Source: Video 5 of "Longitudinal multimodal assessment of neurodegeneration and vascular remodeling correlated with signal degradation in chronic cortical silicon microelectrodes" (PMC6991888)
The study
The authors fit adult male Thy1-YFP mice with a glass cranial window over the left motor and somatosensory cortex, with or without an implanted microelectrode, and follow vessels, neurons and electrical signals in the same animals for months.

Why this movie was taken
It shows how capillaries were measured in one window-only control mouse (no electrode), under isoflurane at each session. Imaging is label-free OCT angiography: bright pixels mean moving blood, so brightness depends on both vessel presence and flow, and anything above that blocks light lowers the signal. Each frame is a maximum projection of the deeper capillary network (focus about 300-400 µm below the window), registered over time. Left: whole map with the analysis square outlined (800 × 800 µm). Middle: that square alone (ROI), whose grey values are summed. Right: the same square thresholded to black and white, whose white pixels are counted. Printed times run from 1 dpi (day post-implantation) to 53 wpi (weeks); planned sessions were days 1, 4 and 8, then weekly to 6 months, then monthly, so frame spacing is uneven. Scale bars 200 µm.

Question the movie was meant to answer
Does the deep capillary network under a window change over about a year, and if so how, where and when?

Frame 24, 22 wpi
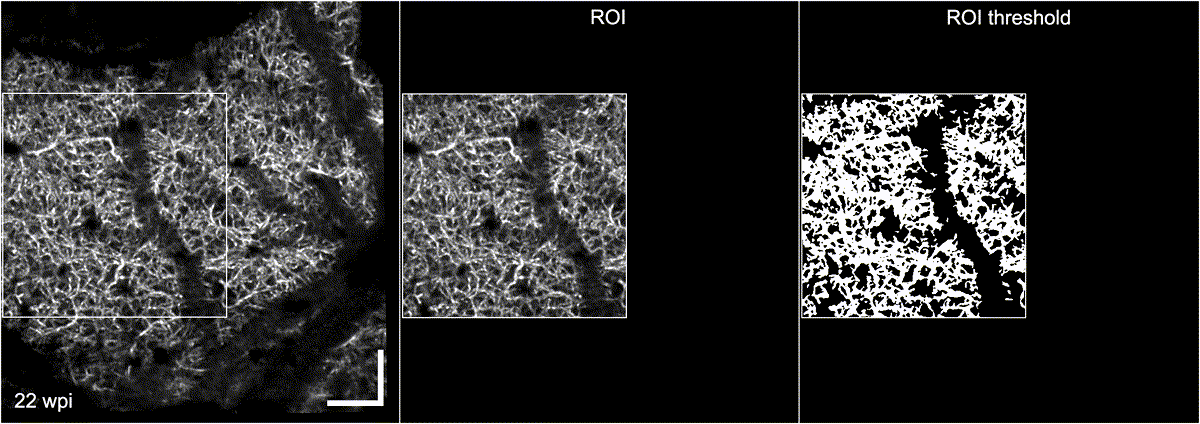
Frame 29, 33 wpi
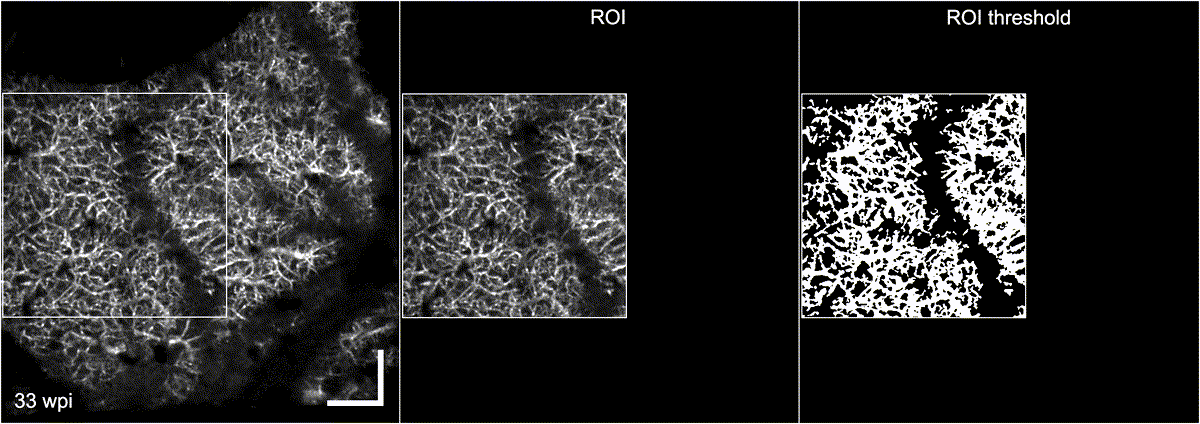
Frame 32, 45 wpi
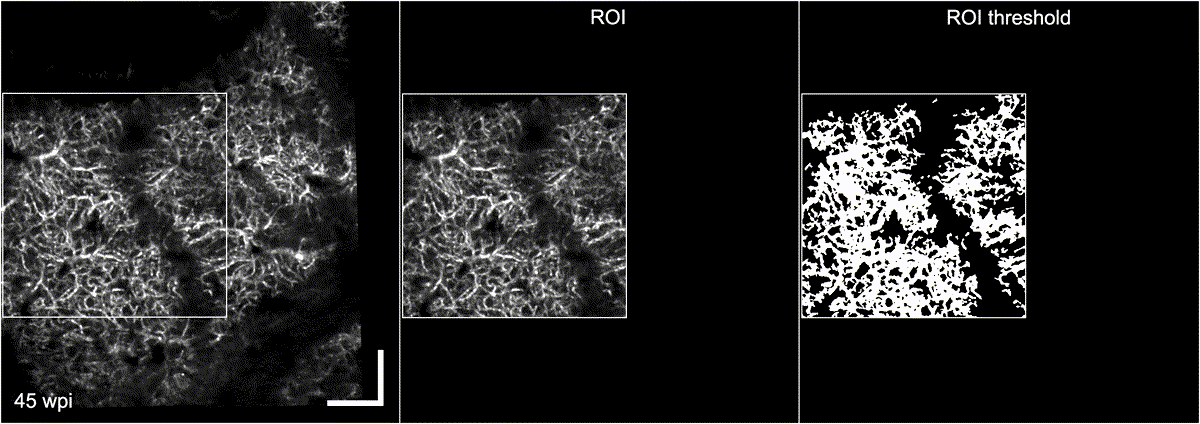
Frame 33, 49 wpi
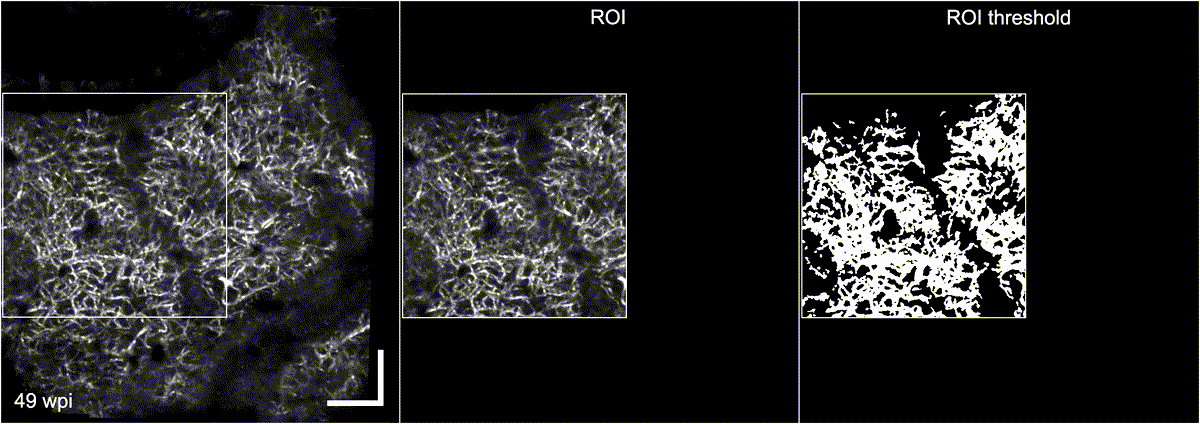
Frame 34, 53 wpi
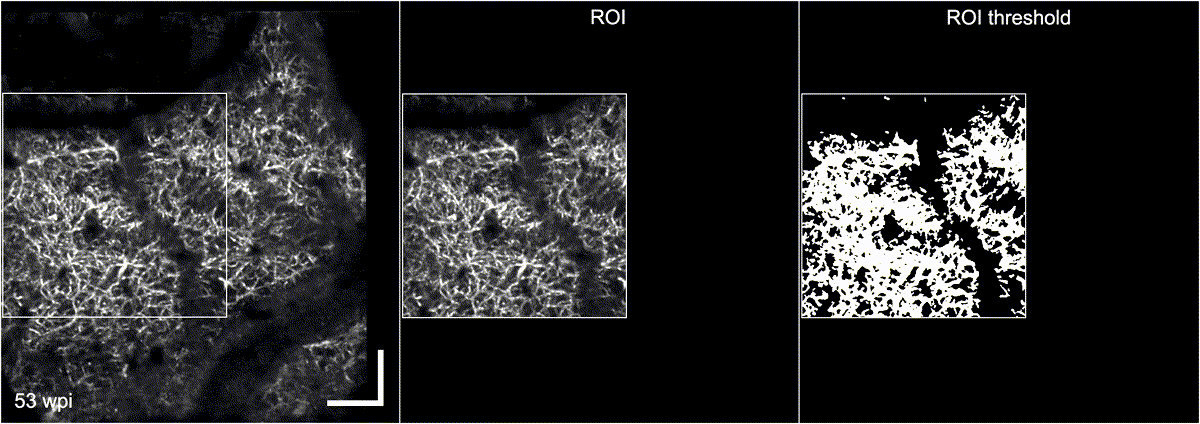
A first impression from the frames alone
Perfused signal behind the advancing dark rim, so the rim becomes a dark strip with signal on both sides. Seen: faint flecks lie behind the rim from about 22 wpi. At 53 wpi a broader faint strip lies there, and small white specks appear along the top edge of the thresholded square, with the blank strip between them and the intact mesh. A simple opaque sheet should stay dark behind its front. Inference: ingrowing bone or dura may carry its own vessels, or the layer may thin behind a thick leading ridge. New dural or bone vessels following a front of regrowth would be a second, non-cortical bed that enters a 'deep capillary' count.

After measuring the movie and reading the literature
Blood-flow signal reappears behind an advancing dark edge
As new tissue creeps under a mouse's brain window, the deep blood-vessel map goes dark along the creeping edge, yet some weak moving-blood signal comes back behind that edge, so the covered area is not simply blacked out.

Two things come first. The test that would settle the cause, the depth of the moving blood, cannot be run on projections. And the feared effect on the capillary count came out against the claim: specks behind the edge make up 27 of 23,381 white pixels.

The observation itself holds. Under a long-lived cranial window, dura or bone grows in from the margin and shades the cortex. In this mouse the dark edge moves from row 24 at 2 wpi to row 121 at 53 wpi. Flecks lie behind it from about 18-22 wpi. Only the last 2 of 34 frames show a row or strip of signal beyond a dark gap; at 53 wpi it reaches 27 grey, beyond a gap of about 50 um.

The pattern repeats in 2 of 3 other deep-map movies: one window-only animal (SD2) and one electrode animal (SD6); SD7 is unclear. In SD2 the signal rises again behind a gap of 52-88 um in 7 of 7 late sessions measured, though only in 4 of 7 rows in the first. The shallow map of that same animal shows branching vessels within the advancing layer and a bright vessel along its front. That is one animal, and whether those vessels are new or older dural vessels is not settled.

What feeds the deep strip remains open. Old cortex seen through a thinner part of the layer should keep the old mesh pattern. The main strip did not match it (r=0.19, p=0.10), while 7 of 7 uncovered patches dimmed to the same brightness did. Blur under bone was not simulated, and isolated SD2 sessions did match earlier mesh or showed shadows of shallow vessels, so cortex stays possible. Two flecks moved further than the cortex did, toward the edge's direction of advance, which weakly favours a source in the layer. But the deep pattern copied the same-session shallow vessels in only 1 of 9 sessions, and line noise fills parts of two SD2 frames. The rim as a shadow of a sloping margin is inference.

The source paper reports regrowth in all animals and superficial vessel growth, and Fig. S3 shows vessels over darkened areas. Its caption says regrowth prevents imaging. Figs 1, 8, 9, S1, S3, S4 and the Video 5 page do not show or describe the rim. This is a new detail of a familiar window artefact. Its practical lesson is that an ROI said to avoid regrowth is entered by it from 45 wpi, mainly by losing mesh.

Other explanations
1. Original cortex seen faintly through a thinner layer behind a ridge (about 25%, lowered). Against: in the main movie the 53 wpi strip matched the frame 24 mesh at r=0.19, p=0.10, whereas 7 of 7 uncovered patches of the same size, dimmed to 18 grey and dithered, still matched (r 0.27-0.60, p 0.02 or less). The control does not mimic blur or defocus under bone, so cortex is not excluded, and 0.19 lies slightly above the null mean of 0.09. In SD2 strips were mostly at null. For: frame 28 against frame 20 reached 0.52, p=0.000, though the other three references did not agree; frame 38 against frames 22 and 24 gave p=0.000 and 0.049, but there the cortex control itself failed (about 0.1); at frame 34 deep signal is lower beneath shallow vessels (1 of 9 sessions, p=0.000), suggesting a source below them.
2. Projection tails of shallow vessels (about 12%). For: near-threshold positive matches at frames 26, 28, 31. Against: 0 of 6 other sessions.
3. Motion or decorrelation noise (about 18%). For: line noise at SD2 frames 34-35. Against: vessel-like flecks in non-striped frames and in SD6.
4. Registration edge: unlikely for the ROI strip, which lies away from the border; possible for the topmost 53 wpi band.

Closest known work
- PMC6991888 (source, opened) is the nearest: same regrowth, superficial vessel growth, and vessels over regrowth in Fig. S3. What is left as new is only the description of signal returning behind a dark rim in the deep map.
- PMC13336979 (opened at matching passages): skull regrowth limits transcranial windows over weeks in multiphoton imaging; no OCT rim or returning flow found there.
- PMC7339873 (opened at matching passages): OCT through a ceramic implant over 28 days; no vascular front found there.
- PMC9189679 (abstract only): calvarial vessels recover earlier than cortical ones after ischemia; not regrowth under glass.
- PMC7011942 (abstract only): acute OCT angiography of electrode insertion.
The source's cited reports of regrowth (refs 22, 33, 34) were not found by search, so prior description there is not excluded.

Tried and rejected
- Strip equals earlier cortical mesh: not supported in the main movie; dimmed controls worked 7 of 7, earlier unscaled tests agree; SD2 mostly null with the exceptions listed under rivals.
- Strip copies same-session shallow vessels (SD2 registered to SD1 at scale 0.5): 1 of 9 sessions positive, no correction for multiple tests; shallow-deep alignment control was itself weak (0.08-0.15) though above its null in 9 of 9, with local offsets up to 26 px at frame 38.
- Specks bias the count: rejected, 0.12%.
- Flecks fixed in cortex: 2 flecks moved more than the cortex, too few and matched by position only; cortex alignment is poor at frames 33-34 (0.34-0.35).
- Checks crashed and were rerun as 30 and 40.

